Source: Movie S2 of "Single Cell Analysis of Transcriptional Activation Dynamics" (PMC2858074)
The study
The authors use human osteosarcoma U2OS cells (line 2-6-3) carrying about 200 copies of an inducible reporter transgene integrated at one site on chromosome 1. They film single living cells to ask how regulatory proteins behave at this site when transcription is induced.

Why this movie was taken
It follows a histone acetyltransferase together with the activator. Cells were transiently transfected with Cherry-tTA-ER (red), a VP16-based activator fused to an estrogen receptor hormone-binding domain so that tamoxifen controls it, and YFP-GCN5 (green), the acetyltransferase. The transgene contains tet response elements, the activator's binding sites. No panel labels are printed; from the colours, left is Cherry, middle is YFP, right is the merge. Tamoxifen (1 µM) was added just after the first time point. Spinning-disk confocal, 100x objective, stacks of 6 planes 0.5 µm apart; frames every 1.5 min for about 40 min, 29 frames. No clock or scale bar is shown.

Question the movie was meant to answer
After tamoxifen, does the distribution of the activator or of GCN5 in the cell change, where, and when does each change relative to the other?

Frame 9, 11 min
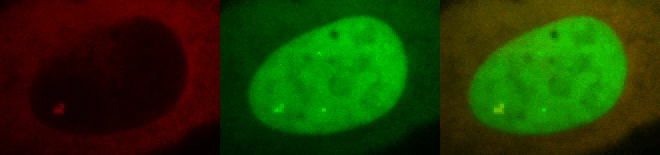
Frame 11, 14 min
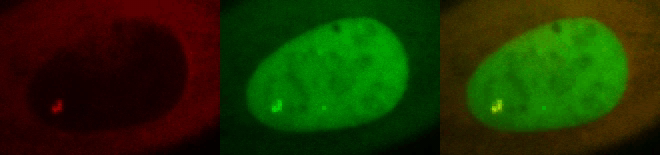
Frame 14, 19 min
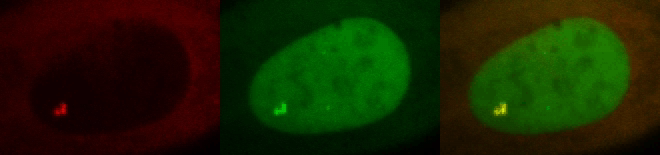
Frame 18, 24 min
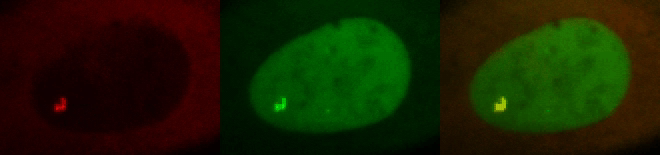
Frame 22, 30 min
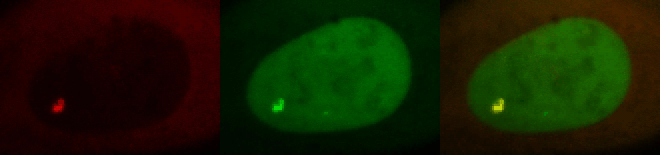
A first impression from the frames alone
GCN5 enrichment keeps climbing after the activator at the array has levelled off. Seen: both proteins brighten together from about 11 to 17 min. Activator then flickers around a plateau, while the GCN5 excess over nearby nucleoplasm keeps growing, from about 1.2-fold at 19 min to about 2.2-fold at 40 min in the notes. Known: VP16-type activators recruit GCN5-containing complexes, and GCN5 has a bromodomain that binds acetylated histones. Inference: this could be a second, slower phase in which acetylated chromatin or newly recruited factors retain GCN5, so the GCN5-to-activator ratio would reflect the array's history. Alternatively, a fading free pool makes a constant array signal look more enriched, or the two fluorophores bleach differently.

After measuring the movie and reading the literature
GCN5's "later rise" is probably mostly display scaling
In this one filmed cell GCN5 looks more and more enriched at the switched-on gene array up to 40 minutes, but so does the activator when each is measured against its background, and at most a doubtful 20-30% difference between them is left.

Limits first. This is one cell in one movie, and no other movie shows GCN5. The deciding tests (raw stacks from several cells, a bromodomain mutant, FRAP at the array) cannot be run here. One set of measurements also goes against my reading: when both proteins are compared with the same compartment and no camera offset is removed, GCN5 still gains 1.20- to 1.28-fold on the activator between 19 and 40 min, with intervals above 1.

What is seen: the GCN5 spot stands out more and more from the nucleoplasm, 1.6- to 1.7-fold over that time. In raw display units the activator spot is flat and GCN5 rises 1.2-fold, mostly before about 26 min.

The first reader compared GCN5 relative to a darkening background with the raw brightness of the activator. The activator's backgrounds darken too. Relative to them it also climbs, 1.26- to 1.59-fold. So the claimed contrast, 1.2 to 2.2 against a plateau, shrinks to a residue of 0 to about 28%, with an outlying 1.37 for one choice of offset. With each protein divided by its main pool the residue is nil (1.02, 0.92-1.12). With each corrected by its own pixel-noise gain it is also nil (0.98, 0.83-1.17), and half-times agree at 16.4 and 16.3 min. I trust the red nuclear reference least, because it is only 15-23 grey levels and near an unknown black level.

Brightness appears to be adjusted frame by frame in each channel: panel maxima stay in a narrow band, noise gain falls with the mean, and jitter is shared within but not between channels. That is inference. The Methods do not describe it, nucleoplasm does not follow the array peak (r 0.16), and bleaching may contribute.

The measurement can find a late factor: the MS2 RNA reporter gains 2.15-fold raw and 3.0-fold pool-normalised on the activator, in one cell.

The source paper plots the same quantity for 7 cells. In Fig. 4B both curves overlap closely, near 60% at 20 min and still rising, so the activator has no early plateau on average. Its error bars and separate normalisation could hide a 20% difference. FRAP in U2OS nuclei shows GCN5 exchanging within about 10 s, though not at a VP16 array.

I conclude that most of the apparent divergence is a normalisation artefact over shared slow accumulation. A small real GCN5 gain is possible; its cause, including acetylated-chromatin retention, is untested.

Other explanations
1. Real extra GCN5 per activator, any mechanism, about 12%. For: raw ratio 1.22 and same-compartment ratios 1.20-1.28, intervals above 1; raw half-time 1.1 min later for GCN5. Against: 1.02 and 0.98 by the other two corrections; 7-cell curves overlap. Bromodomain retention as the cause would be a smaller part and is untested; no mutant, catalytic-dead or FRAP data here.
2. Channel-specific bleaching or fading pools rather than scaling, about 10%. For: both backgrounds fall; nucleoplasm does not follow the array peak (r 0.16); a neighbouring nucleus in S3 also dims, 97 -> about 70, which fits bleaching or scaling. Against: noise gain falls with the mean.
3. Clipping or focus/shape change, about 3%. Array tops hold equal pixels but stay below 255, and red area above threshold is fairly steady (88-117 px from frame 13). Six-plane stacks reduce but do not exclude focus effects.

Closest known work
PMC2858074 (source, opened): same movie and proteins; Fig. 4B gives joint slow accumulation, differing from the proposed early activator plateau. It reports a roughly 2 min Brd2 lag that needs its bromodomains, so the idea of acetylation-dependent later arrival is already there for Brd2, not GCN5. PMC5599802 (opened, passages): GCN5 in U2OS nuclei recovers fully by about 10 s in FRAP; same protein and cell type, but not a VP16 array or an induction. It lists Hassan et al. 2002 (Cell 111:369) on bromodomains anchoring complexes to promoter nucleosomes; only the reference was seen. PMC4115480 (abstract only): FRAP assay for bromodomain binding. What would be left as new is only a late rise of GCN5 per activator, which is not established.

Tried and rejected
First automatic tracker locked onto cytoplasm in frames 1-6; discarded. Nucleoplasm versus array-peak correlation (r 0.16) did not support simple maximum-rescaling. Noise gain in frames 1-9 was erratic; only later frames were interpreted. My first report leaned on the nucleus/cytoplasm reference pair, which gives the flattest ratio; a check shows that other references give 1.20-1.28, so I lowered my confidence. Pol II's pool-normalised 0.51 was not interpreted because its red reference falls to 0.37. S1 not quantified.

